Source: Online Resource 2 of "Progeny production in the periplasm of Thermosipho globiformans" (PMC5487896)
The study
The authors use high-temperature light microscopy, with fluorescence and electron microscopy, to study growth and shape in this anaerobic, heat-loving, Gram-negative bacterium. Its rods have a sheath-like envelope, the toga, made of an outer membrane and an amorphous layer. The authors use 'cell' only for the cytoplasmic membrane and what it encloses, so one rod may hold several cells. Cultures also contain round forms called spheroids.

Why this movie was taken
To watch individual living rods early in growth. Strain MN14, with no mutation or drug treatment reported, was sealed in an anaerobic chamber, pre-cultivated for 1.5 h at 68 °C and filmed at about 65 °C. The scene is from 70 min after observation began. It is a single transmitted-light view without phase contrast; no fluorescent marker is described. The usual objective was 40×. An arrow at the start marks the site of interest on a rod. Scale bar 10 µm. Frame interval and playback speed are not stated.

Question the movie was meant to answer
Does the shape of the marked rod change over time, and if so where, how quickly and in what way?

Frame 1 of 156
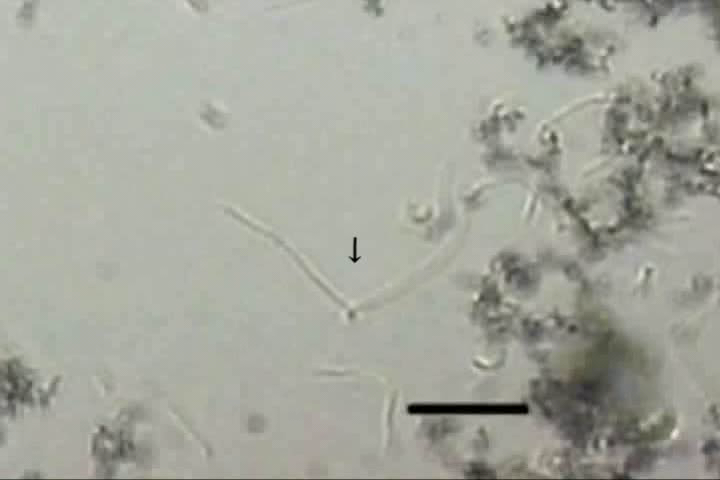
Thermosipho globiformans grows as rods built from two nested compartments: one or more cells, each enclosed by its cytoplasmic membrane, inside a shared toga of outer membrane and amorphous layer. In bacteria generally, turgor presses the membrane outward while the peptidoglycan wall bears the load and sets the shape. A rod elongates as new wall is inserted, and its envelope must expand to match. In Thermotogales the toga can extend beyond the cell, so growth of the two layers need not be strictly coupled. By following one living rod near 65 °C, the experiment asks whether shape changes smoothly or abruptly at a particular site.

The marked rod is already long, and its two arms, each more than 10 µm, meet in a sharp V below the arrow. A small, compact, refractile body sits at the vertex. The bend could mark a junction between cells, a locally weakened wall, or two rods touching end to end; without a membrane label these cannot be separated. The fainter, broader arm probably lies out of focus, so its apparent width is unreliable. Other slender rods, some bent, lie nearby among dark aggregates. One still frame cannot show whether the vertex is growing, bulging or stable.

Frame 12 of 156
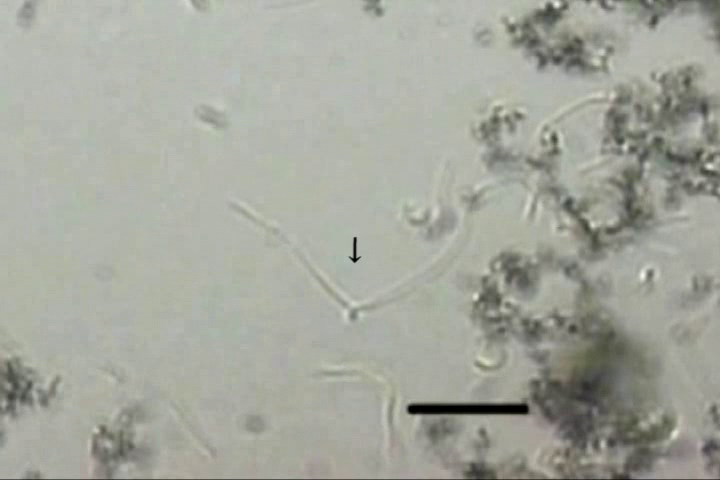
The marked rod holds its shape over this interval: both arms keep their lengths within what can be resolved, and the vertex neither opens, closes nor swells. Its envelope is therefore bearing turgor without visibly yielding at the bend. Slow wall insertion could still be under way, because elongation over so short a stretch may be too small to see, and without a frame interval no rate can be given.

The small refractile body stays at the outer side of the vertex, which suggests that it is attached rather than drifting past. It could be a local bulge of the toga, a tiny spheroid or an adhering particle. The fainter arm now looks narrower and better defined as the focus shifts, supporting the earlier view that its breadth was optical. The two arms still meet at the vertex, as expected of one bent rod or two joined rods, but a shared toga cannot be confirmed.

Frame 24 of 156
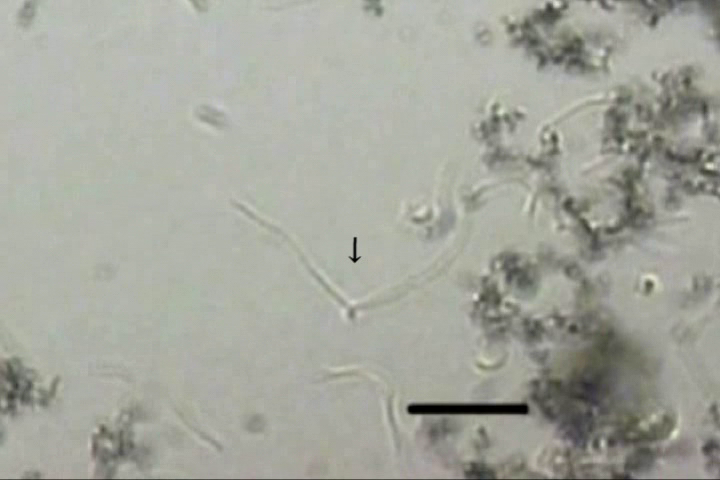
The marked rod still shows no growth or swelling at the vertex: its two arms meet at about the same angle, and the small refractile body stays attached at the outer side. What changes is the course of the better-focused arm, which takes on a slightly more wavy outline, with a shallow bend between the vertex and its free end. Its length does not measurably change, so this looks like flexing rather than elongation.

The neighbouring bent rod also shifts gradually, its free end dipping and its other arm tilting, and another rod nearby moves a little. Motion shared by separate rods points to thermal agitation or weak fluid flow acting on long, compliant filaments, more than to local wall remodelling. The shallow bend might lie at a more flexible place, such as a boundary between cells within one toga, but without a membrane label that is a guess. The sharp vertex keeping its angle while the arm flexes suggests that the bend is relatively stiff or held in place.

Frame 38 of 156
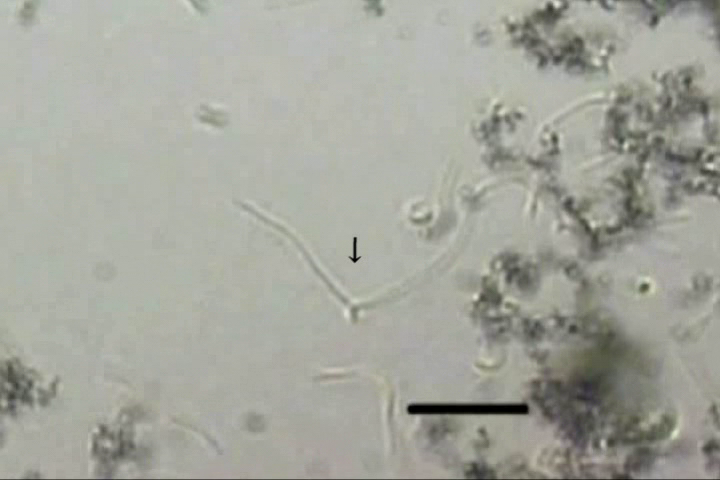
The marked rod begins to push a stub out of its bend. The attached body, a single compact core until now, lengthens away from the junction: its far edge goes from about 1.2 to 1.5 µm from the point where the arms meet, and its dark core stretches into a short peg with bright flanks. Something at the vertex is yielding outward while both arms keep their width, so the change is local rather than a general loss of shape.

In *Thermosipho globiformans* generally, rods turn into multicellular spheroids through a defect in peptidoglycan formation (title of the species description, cited in PMC6395878). A weak patch of wall at the bend, through which turgor pushes membrane or toga, would fit, but nothing here reports the wall. A particle turning on its attachment could also look longer, so lasting outgrowth is not yet certain.

The better-focused arm still flexes without measurable change in length. The neighbouring bent rod also changes posture, and a slender rod farther away becomes more curved and partly fades, so passive motion continues in rods that show no such outgrowth.

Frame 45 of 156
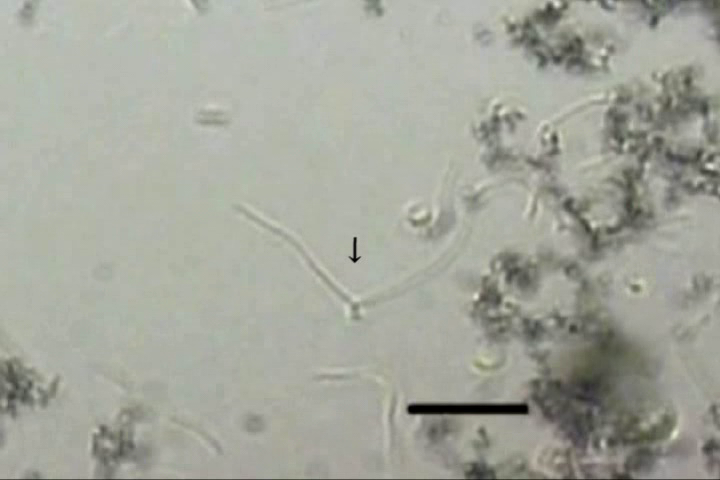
The outgrowth at the bend now divides into two parts. The peg develops a second dark core at its outer end, beyond the core that stays beside the junction, with a faint waist between them. A stub that widens at its tip into a small vesicle would look like this, with the waist as its neck. A second particle turning into view remains possible, but the outer core appears in line with the lengthening peg, which favours outgrowth of the rod's own envelope.

Both arms keep their lengths within error and their widths, so the yielding is still confined to the vertex. The better-focused arm keeps its shallow bend, a hint that this curve is partly built into the wall.

A short, free body nearby turns to a new orientation and a small particle drifts, while the long marked rod barely moves. Thermal motion or weak flow could explain this: rotational drag rises steeply with length, and the rod may also be tethered among the aggregates.

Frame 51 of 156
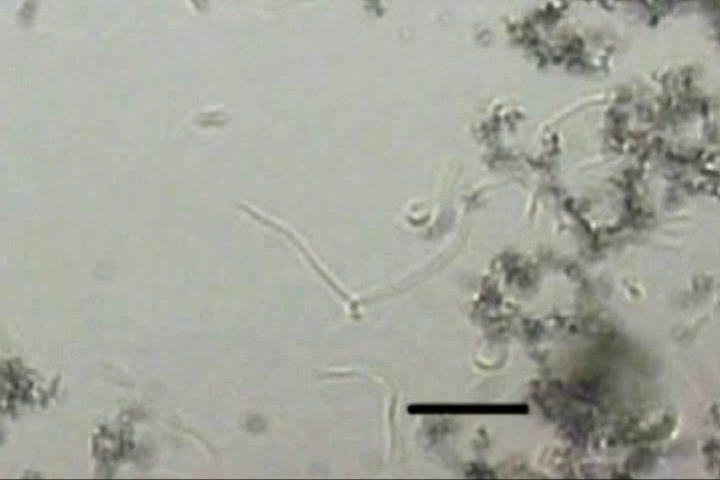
The outer part of the body at the bend becomes a distinct compartment. Its dark core is now clearly separate from the one beside the junction, the waist between them has sharpened, and the two centres lie nearly 1 µm apart. This is what a small vesicle on a short neck would look like as it rounds up outside the rod. Whether it holds cytoplasm, as a budding wall-deficient cell would, or only periplasm under a stretched toga cannot be told without a membrane or cytoplasmic label.

The arms do not swell, and any change in their length is within error, so the wall still holds the rod shape away from the vertex. The shallow bend midway along the better-focused arm also persists. The other arm keeps its curve up toward the rods and aggregates, where contact would probably damp its motion.

The short free body tilts slightly again and the neighbouring bent rod shifts only a little, so passive motion continues.

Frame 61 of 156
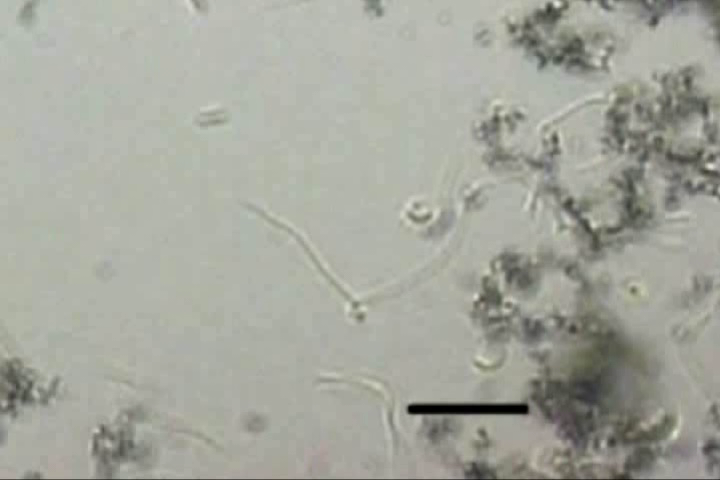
The outer compartment at the bend rounds up and moves a little farther out. Its core turns from a flat patch into a round, darker spot, its centre goes from about 1.0 to 1.1 µm from the junction, and a bright rim begins to surround it. A vesicle filling under pressure takes this form, because a membrane without a load-bearing wall relaxes toward a sphere. The sequence of peg, waist and then round compartment is hard to get from focus alone, although its contents remain unknown.

The better-focused arm measures a few tenths of a micrometre shorter than at the beginning, close to the error, and its free end has shifted toward the vertex. Bending or slight tilt could do this, but so could rod envelope being drawn into the outgrowth. The curve partway along that arm looks a little more angular at the same place, which fits a lasting curvature or a more flexible site. Distant rods change contrast as the focus shifts.

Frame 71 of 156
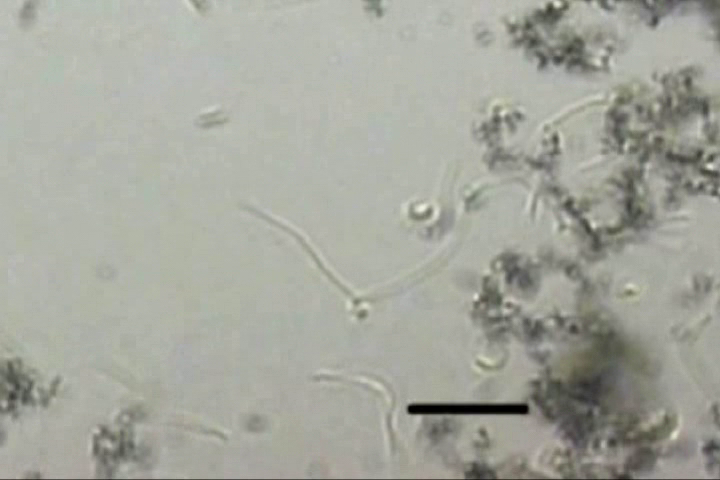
The round compartment at the bend enlarges. Its core widens from about 0.6 to 0.7 µm, and it stays joined to the vertex through the smaller dark part beside the junction. Each step is near the resolution limit, but the increase is steady, so the rod is probably forming a small spheroid or toga bleb at this site.

The vertex itself now starts to move. It shifts about 0.3 µm toward the line joining the arm ends, while rods and aggregates stuck elsewhere stay in place. The better-focused arm measures slightly shorter, within error for this stretch but in the same direction as before. Arms being drawn into the outgrowth would move the vertex this way, although flexing of the rod could also do so.

The slightly angular look of the curve in the better-focused arm has softened at the same site, which points to small elastic flexing on top of a lasting curvature. The neighbouring bent rod and the short free body move only slightly and form no such body.

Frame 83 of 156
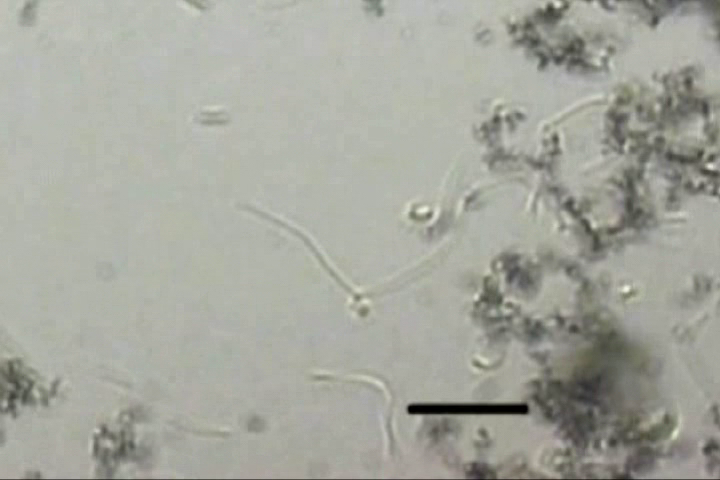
The body at the bend keeps enlarging: its round core widens from about 0.7 to 0.8 µm and a bright rim now surrounds more of it. Growth through a stalk that stays narrow fits pressure-driven filling of a vesicle, with the surrounding wall still holding the rest of the rod in shape. It could be a wall-deficient cell emerging under the toga or an outer-membrane bleb; the transmitted light cannot separate these.

The vertex moves a further 0.1–0.2 µm toward the line joining the arm ends. The better-focused arm does not change length by more than the error, and its curve stays smooth at the same site.

The second arm stays broad and double-edged, as expected of a rod out of focus, so its width says nothing about swelling. It bends up beside a crescent-shaped body and toward a curved segment entering the aggregates. If these are one filament, its far end may be anchored there, but overlapping separate rods could look the same. The short free body turns again.

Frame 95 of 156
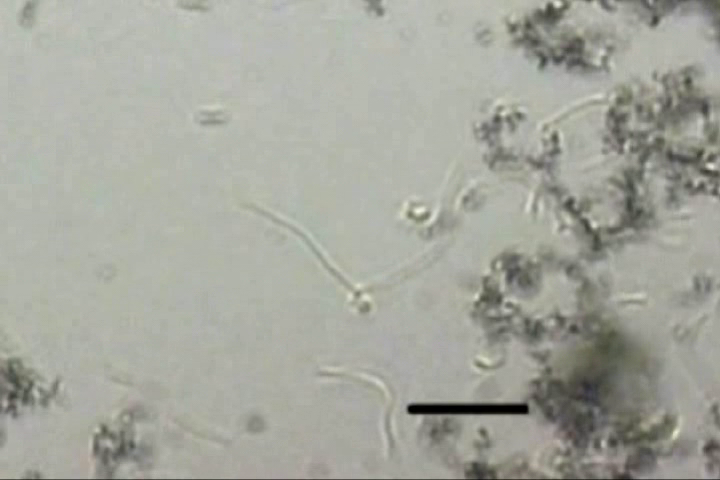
The body at the bend goes on growing and is now a rounded, rimmed compartment on a narrow stalk. Its core widens from about 0.8 to nearly 0.9 µm, while the vertex advances another 0.3 µm toward the line joining the arm ends. That the two continue together suggests a link: as the outgrowth takes up envelope, and perhaps cell contents, the arms may be drawn toward it. The better-focused arm is only marginally shorter over this stretch, so the link rests on the longer trend.

The curve in that arm stays at the same site, and neither arm bulges, so the yielding remains at the vertex. The second arm stays broad because it is out of focus.

Beyond the nearest aggregates, a compact bright body appears as a short rod and stays elongated, most simply because a small free rod tipped from end-on to lying flat. A round outline here therefore need not mean a spheroid. The body at the vertex differs, because it grew from a peg while attached to the rod.

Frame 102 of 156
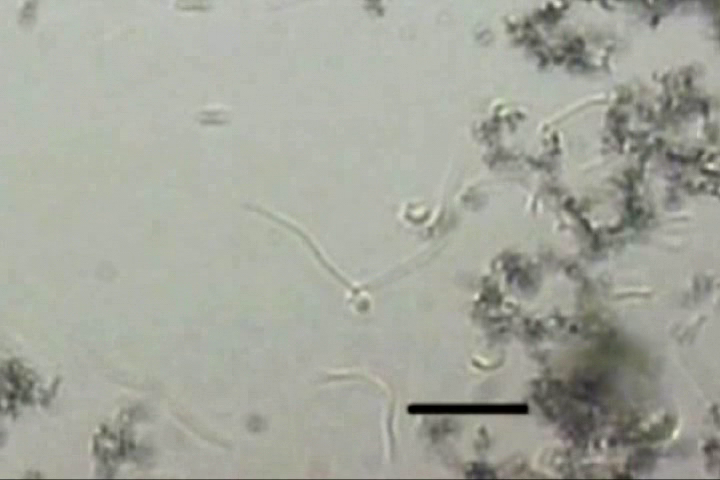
The body at the bend keeps the form of a rimmed sphere and adds little to its size over this short stretch. Its core is about 0.9 µm across, and its centre stands slightly farther from the junction, so slow filling fits, although the step is within error. The vertex shifts a further 0.1–0.2 µm in the same direction as before.

The better-focused arm keeps the same shallow curve at the same site and the same length within error, so the envelope along the arms still shows no visible yielding. The second arm remains faint and out of focus.

A crescent-shaped body lying just above the second arm opens slightly and loses contrast. It is separate from the short rod beyond the aggregates that tipped flat earlier. Tilting of a curved cell or a small focus change would explain it, and either could alter the rim contrast at the bend, but not the steady increase seen there over the preceding intervals.

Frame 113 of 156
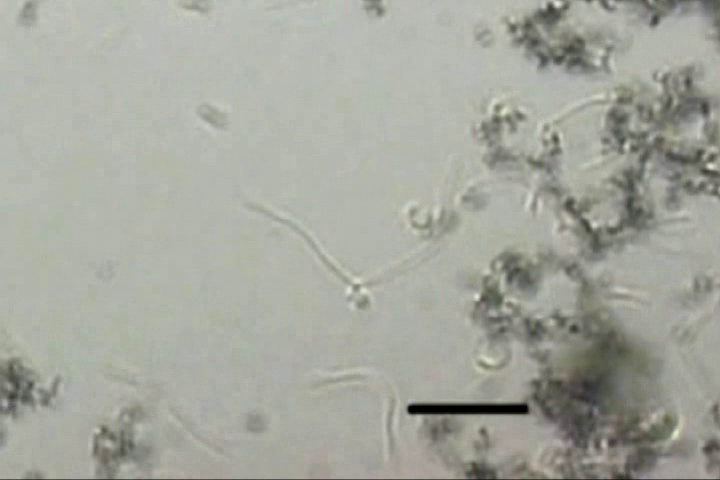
The vertex of the marked rod advances clearly, by roughly 0.3–0.4 µm toward the line joining the arm ends, carrying its round body with it. The body hardly grows here: its core stays about 0.9 µm across. Filling may have slowed, or the increase is too small to resolve. A small darker spot begins to show beside the neck, so the outgrowth may have a second, smaller part.

The better-focused arm keeps its shallow S and shortens by no more than the error, while the second arm runs straighter from the vertex toward the crescent-shaped body. An arm held at its far end and drawn in at the vertex would straighten in this way, but drift of a flexible rod could do the same. Neither arm bulges.

The short free body turns from level to oblique and looks more compact, probably because it also tilts. The neighbouring bent rod shifts slightly and its corner fades, while the crescent-shaped body opens further. Passive motion and focus explain these.

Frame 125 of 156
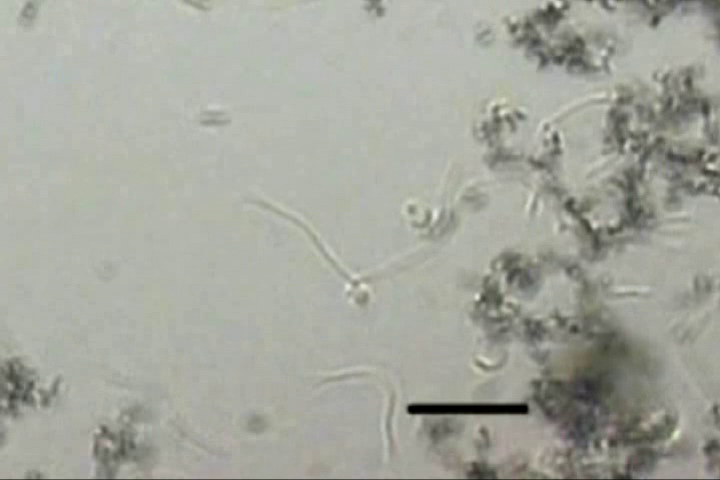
The body at the bend resumes growing and is plainly compound. Its larger, round part widens from about 0.92 to 0.98 µm inside a more complete bright rim, and a smaller dark spot sits beside the neck. It may be a spheroid with a second small vesicle, a cell beside a toga bleb, or a lobe of one irregular outgrowth; only a membrane label could tell.

The vertex moves about another 0.3 µm in the same direction. The shallow S in the better-focused arm persists and the arm does not bulge, so its wall still holds the rod shape away from the vertex. The second arm looks broader and double-edged for a time along the same course, a focus effect rather than swelling of the toga.

The neighbouring bent rod's corner again appears as a continuous curve, so it is probably one bent filament. It has formed no body at its corner, so sharp bending alone does not seem enough to cause one. The short free body turns back to level, consistent with passive rotation.

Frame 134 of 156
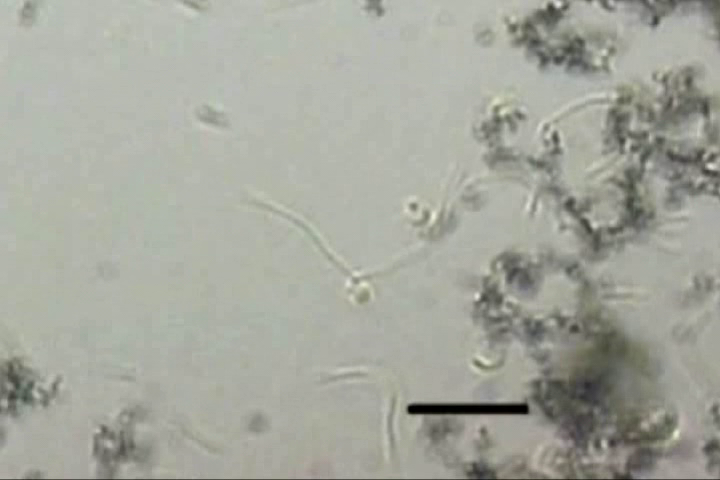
The marked rod carries a persistent two-part outgrowth at its bend: a larger round part about 1 µm across at its core, with a bright rim, and a smaller lobe beside the neck. The larger part grows too little here to resolve, but it keeps its rounded form while the second arm sharpens, so its shape does not depend on focus. A small spheroid or toga bleb on a short stalk is the most likely reading. Its contents, and whether its membrane is continuous with the rod's toga, remain unknown.

The vertex continues its slow advance toward the line joining the arm ends, by about 0.2 µm. The better-focused arm measures shorter than it did at the start by well over a micrometre, although its value varies over this stretch. Because the arm stays in focus along nearly its whole length, tilt alone is unlikely to account for so large a loss. Drawing of rod envelope into the outgrowth would explain both changes.

The short free body turns oblique again, consistent with passive rotation.

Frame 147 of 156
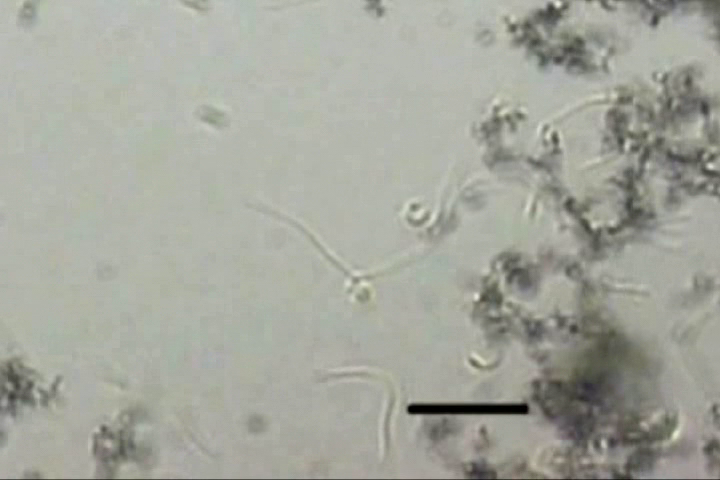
The outgrowth at the bend enlarges slightly while the vertex keeps advancing. The core of its round part is a little over 1 µm across, its centre lies about 1.5 µm from the junction, and the vertex moves a further 0.3 µm toward the line joining the arm ends. The smaller lobe keeps its place beside the neck. Growth is slow enough to be near the error in this stretch, but its direction has not reversed.

The better-focused arm stays about 11 µm long, clearly shorter than at the start. Its free end fades, so a little of that may be tilt. Neither arm swells, so the wall away from the bend still holds against turgor.

The crescent-shaped body above the second arm, which already had a dark spot at one end, closes into a ring as the spot comes nearer the crescent. Its overall size hardly changes, so a curved or dish-shaped cell turning is more likely than expansion. The neighbouring bent rod's corner is continuous, and it still carries no body.

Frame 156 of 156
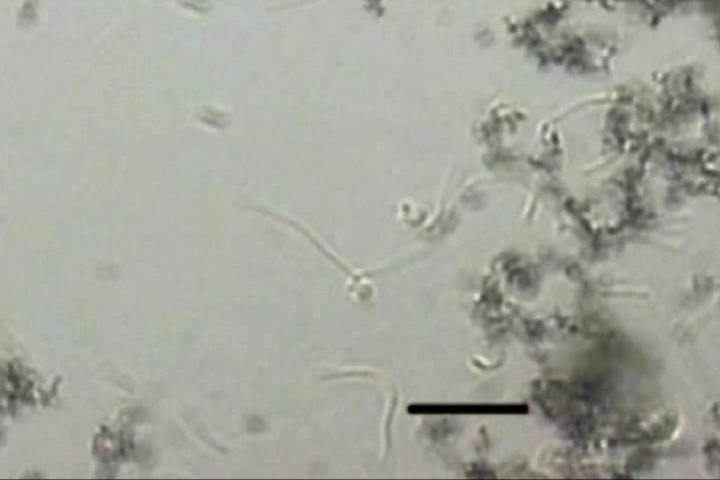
The marked rod ends the movie with a growing, two-part outgrowth at its bend. The round part's core reaches about 1.1 µm, the smaller lobe has a clearer dark centre beside the neck, and the far edge of the cluster lies about 2 µm from the junction. The vertex advances a last 0.2–0.3 µm. Gradual enlargement at one fixed site, with the rest of the rod keeping its width, fits a small spheroid or toga bleb forming where the wall or toga yields. In *Vibrio cholerae*, a different Gram-negative rod treated to become spherical, a single bleb likewise forms on the side of the rod and grows until the cell's contents have moved into it (PMC10602287). Whether contents move here is not shown.

The better-focused arm remains about 11 µm long and keeps its lasting curve.

The crescent-shaped body above the second arm opens again, its dark spot separating from the crescent. This reversal favours a turning curved cell or small cluster over expansion. No abrupt change of shape is seen along the marked rod.

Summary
*Thermosipho globiformans* rods hold one or more turgid cells inside a shared toga, and the wall under the toga normally keeps the rod's shape. Here one rod slowly grows a body out of its bend. Until about frame 26 the vertex carries a single compact core. At frames 31–38 this lengthens into a peg, at frames 41–51 a waist separates an outer core, and by frame 61 the outer part is round. From frame 61 to 156 its core widens almost steadily, from about 0.6 to 1.1 µm, and a smaller lobe appears beside the neck from about frame 111. The far edge of the cluster moves from about 1.2 to 2.1 µm from the junction. Meanwhile, mostly after frame 61, the junction moves about 2.6 µm toward the line joining the arm ends, and the better-focused arm's contour shortens from about 14 to 11 µm through the movie. The neighbouring bent rod neither shortens nor forms a body. The rod is probably forming a small spheroid or toga bleb and drawing in its arms. In this species, spheroid formation has been linked to a defect in peptidoglycan formation (title cited in PMC6395878), but nothing here reports the wall.

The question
The marked rod does change shape, at the vertex. The change is gradual, with no sudden jump: a peg, then a waisted stub, then a slowly enlarging round body. The arms do not swell. Distances could be about 10% off if the pixels are not square, and the rate in minutes cannot be given because the frame interval is not stated. Focus cannot easily explain the order of forms, the steady growth or the moving junction: a fixed dark spot in the aggregates does not enlarge, and adhering material drifts by little more than 0.1 µm. The angle of the V cannot be measured reliably because the second arm is out of focus. The movie cannot show whether the body holds cytoplasm or only an expanded toga, nor whether the arms are one rod. By contrast, in the study's companion movie (Online Resource 1) a balloon forms within about 15 frames, and that rod also shortens as the balloon grows.

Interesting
1. The arm shortens mainly next to the body. The stretch from the vertex to the lasting curve falls from about 9 to 7 µm, while the stretch beyond it changes by about half a micrometre. Rod envelope, and perhaps contents, may be passing into the body. If the rod is about 0.5 µm wide (assumed), the lost length would supply about 4 µm² of envelope, comparable to a sphere of 1.1 µm. Moderate confidence in the shortening, low in the transfer, since the curve could itself migrate and tilt may contribute. Test: membrane and cytoplasmic dyes with three-dimensional imaging of arm length and body volume.

2. The body has two unequal parts from about frame 111. They could be a cell and a toga bleb, two vesicles, or one lobed outgrowth. Moderate confidence in the two parts, low in their identity. Test: stain membranes, DNA and peptidoglycan, or examine the same rod by correlative electron microscopy.

3. The neighbouring rod is also sharply bent, yet shows no comparable body through frame 156. Bending alone may be insufficient, with local wall weakness or a cell boundary also needed. Moderate confidence in the observation, low in its cause. Test: follow many bent rods, map wall and cell boundaries at bends, and score which form bodies.

